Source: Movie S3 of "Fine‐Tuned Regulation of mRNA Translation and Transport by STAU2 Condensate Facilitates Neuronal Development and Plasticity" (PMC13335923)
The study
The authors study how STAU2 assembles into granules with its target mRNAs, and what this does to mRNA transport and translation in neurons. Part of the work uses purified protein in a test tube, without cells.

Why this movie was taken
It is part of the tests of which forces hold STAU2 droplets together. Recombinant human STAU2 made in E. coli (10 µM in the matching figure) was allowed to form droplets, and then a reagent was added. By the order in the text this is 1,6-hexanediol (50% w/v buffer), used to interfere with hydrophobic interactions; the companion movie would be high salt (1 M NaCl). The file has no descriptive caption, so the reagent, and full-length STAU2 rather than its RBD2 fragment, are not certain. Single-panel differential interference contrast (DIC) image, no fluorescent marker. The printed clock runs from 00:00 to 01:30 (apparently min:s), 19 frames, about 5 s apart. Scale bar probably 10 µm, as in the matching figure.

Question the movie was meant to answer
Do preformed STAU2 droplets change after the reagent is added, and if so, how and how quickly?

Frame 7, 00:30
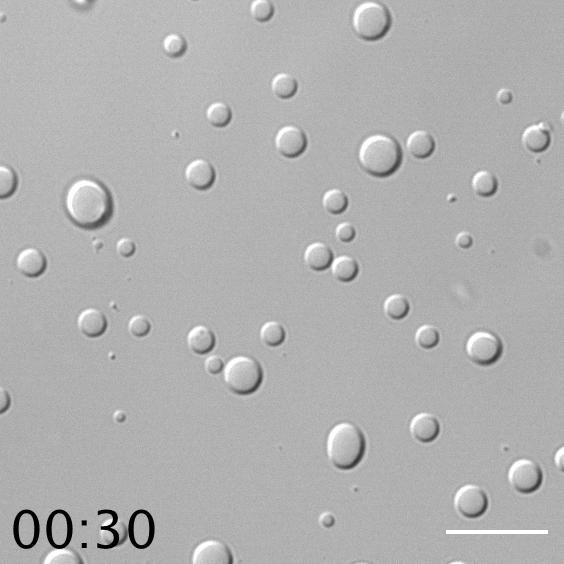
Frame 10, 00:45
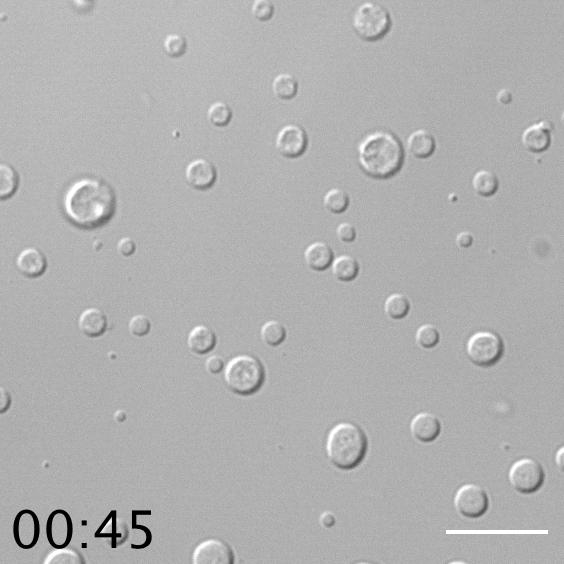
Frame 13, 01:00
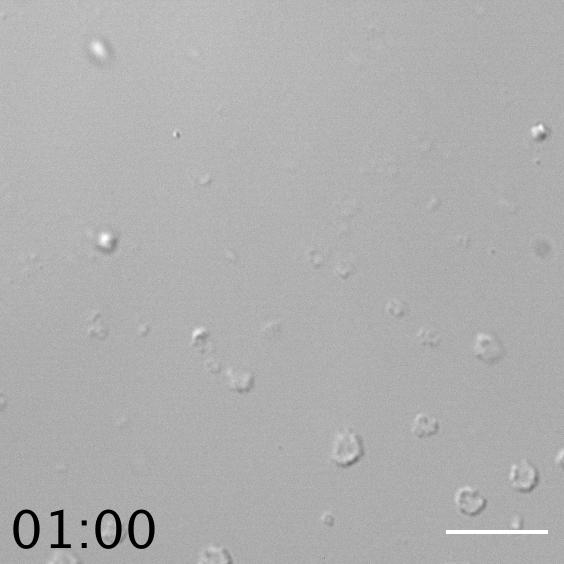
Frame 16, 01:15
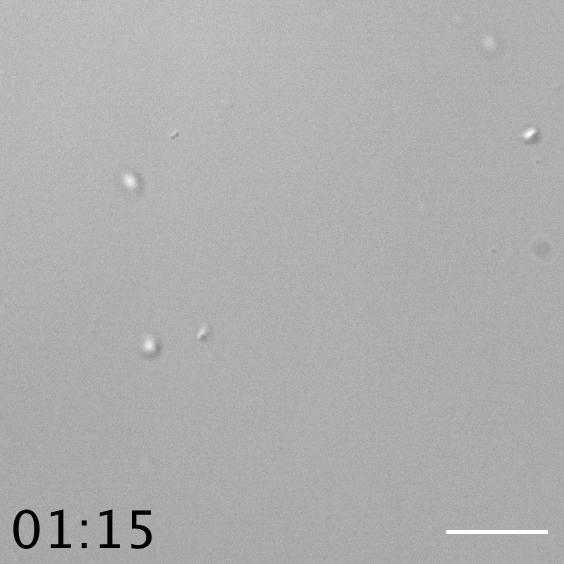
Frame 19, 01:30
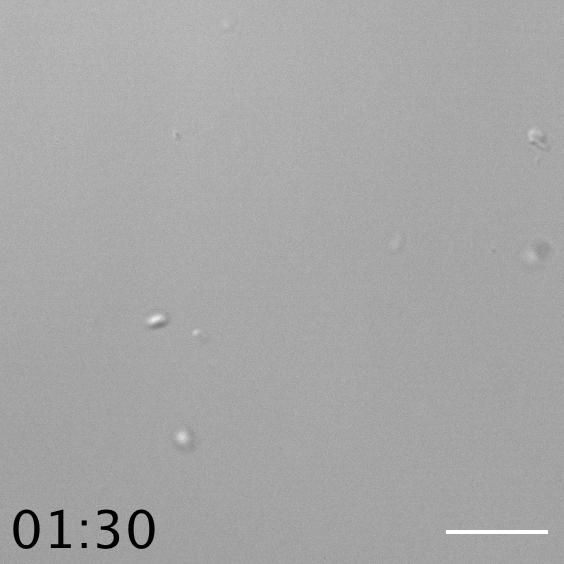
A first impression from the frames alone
A compact bright body becomes more prominent in a fading droplet, outlives it and is carried away. Frames: a faint rim bump by about frame 6-7 becomes a strong spot by frames 10-12, when its host is mottled. The host is gone by frame 13 and the body drifts off, still visible at frame 19. Inference: a pre-existing inclusion may be unmasked as the dense phase fades; protein may compact or aggregate there when reagent arrives; or an outside particle may have landed. Increasing prominence while everything else loses relief makes a reagent-induced solid form worth testing. Alcohols can destabilise folded proteins (established), which would allow new aggregation alongside dissolution.

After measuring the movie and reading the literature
Old speck exposed when a protein droplet dissolves
One bright speck (1 in this movie) left behind when a protein droplet dissolves was already detectable in the droplet's edge within 15-20 seconds of the start, so it was probably an old particle uncovered as the droplet faded, although some new growth is not ruled out.

First, the limits: nothing here can test what the body is made of, whether it is solid, or its true phase volume, and Figure 3 of the paper could not be opened. This is one body in one movie.

The sighting is right. A spot stays at one place on the lower right rim of the largest droplet through frames 1-9, climbs from 20 to 77 grey levels, outlives its host, and drifts away by frame 19.

Was it made by the reagent? The local bump on the rim exceeds all 20 comparison droplets from frame 4, at any dark-rim angle, when a neighbouring droplet still has 91% of its relief. In frame 1 it is not established: 1 of 20 droplets is as high at the same angle and 4 of 20 at their best angle. A particle inside a dense droplet is seen only by its difference from the dense phase, so it gains contrast as that phase thins. The bump does follow host fading (r = -0.988). A visible inclusion in another droplet also gains contrast as its host fades, and both other droplets that leave residues (2 of 2) had a visible inclusion or cap in frame 1. After release the signal does not grow.

Several measurements weaken this. Plain time fits almost as well (r = 0.976), and a joint fit leaves a small growth term, 2.3 standard errors from zero. One body-free large droplet shows 8.6 of rise against 15.6, and one reaches 16.7 at its best angle in frame 9, when mottling has begun. The extrapolation to a vanished host (36-38) matches the free body only at its best nearby position (20-39); at the tracked centre it is 9-31. Early dark pixels are clipped.

I commit to an earlier particle being unmasked and released, at about 75%; reagent-driven growth, perhaps on a seed, gets 14%. The early bump, survival and drift are seen; cause and material are inferred.

The other movies do not decide it. Movie S2 ends nearly empty but showed no obvious inclusion beforehand. Movie S1 has one rod-like particle without dissolving reagent. The Methods pre-spin protein to remove aggregates, which counts against stock aggregates but not later ones or dust.

The paper's passages and supplement that I read mention no residue. The nearest opened paper says solid assemblies can survive hexanediol, and warns that survival does not prove solidity. What is left as new is one instance in STAU2 droplets.

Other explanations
1. Reagent-driven growth or compaction, wholly or on an existing seed: about 14%. For: residual time term, not established in frame 1, host already fading from the first frames. Against: present by frame 4, mostly explained by host fading, no growth after release, 3 of about 40 droplets with residues and 2 of those visible beforehand.
2. Residual dense phase, or lens/focus effect: about 7%. For: bright-dominated image typical of an out-of-focus object; a body-free droplet also shows rim brightening. Against: a discrete body drifts for 30 s after other dense phase is gone.
3. Particle landing from above during the movie: about 4%. For: out-of-focus bodies pass in frames 4-8. Against: none seen to arrive at this site; fixed position and gradual onset. Landing before frame 1 is part of the main explanation.

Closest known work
Nearest: PMC12084347 (passages opened), hexanediol on FUS: more solid assemblies can survive 1,6-hexanediol while liquid ones dissolve, with the warning that resistance does not prove a solid. Same: a structure that survives where liquid dissolves. Left as new: only this one instance, in STAU2 droplets, of an inclusion becoming visible and drifting off; no new principle.
PMC10533390 (passages opened), hnRNPA1: fibrils promoted at the droplet interface. Same: rim position. Differs: amyloid maturation; no hexanediol in the passages read.
PMC8369800 (passages opened): long hexanediol exposure causes re-aggregation in cells, at 10-30 min. Differs: cells, much slower.
PMC13261584 (passages opened), AtGRP2: hexanediol-sensitive droplets; solid aggregates at acidic pH. No freed inclusion in the passages read.
PMC7948595, PMC7898662: not opened, abstracts only, side effects of hexanediol.

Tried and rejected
Wide-flank bump measure and a comparison set with merged droplets gave uninformative nulls: in a check up to 16% of null values exceeded the left bump in frame 1 and still 3% in frame 9. Replaced by single droplets. Difference-of-Gaussian peaks of the two other residues stay roughly flat in frames 1-14 (about 36-50 and 45-57), because rims dominate them; they do not show unmasking. A ring profile of the top droplet was on empty background and dropped. Subtracting scaled frame 1 cannot test pre-existence. A check returned no output; rerun as a check. Drift of about 1 px or less does not explain the motion. Ten searches (all lists of abstracts) found no freed inclusion in STAU2 droplets; counted as nine numbered calls here, so absence is only from what those lists show.

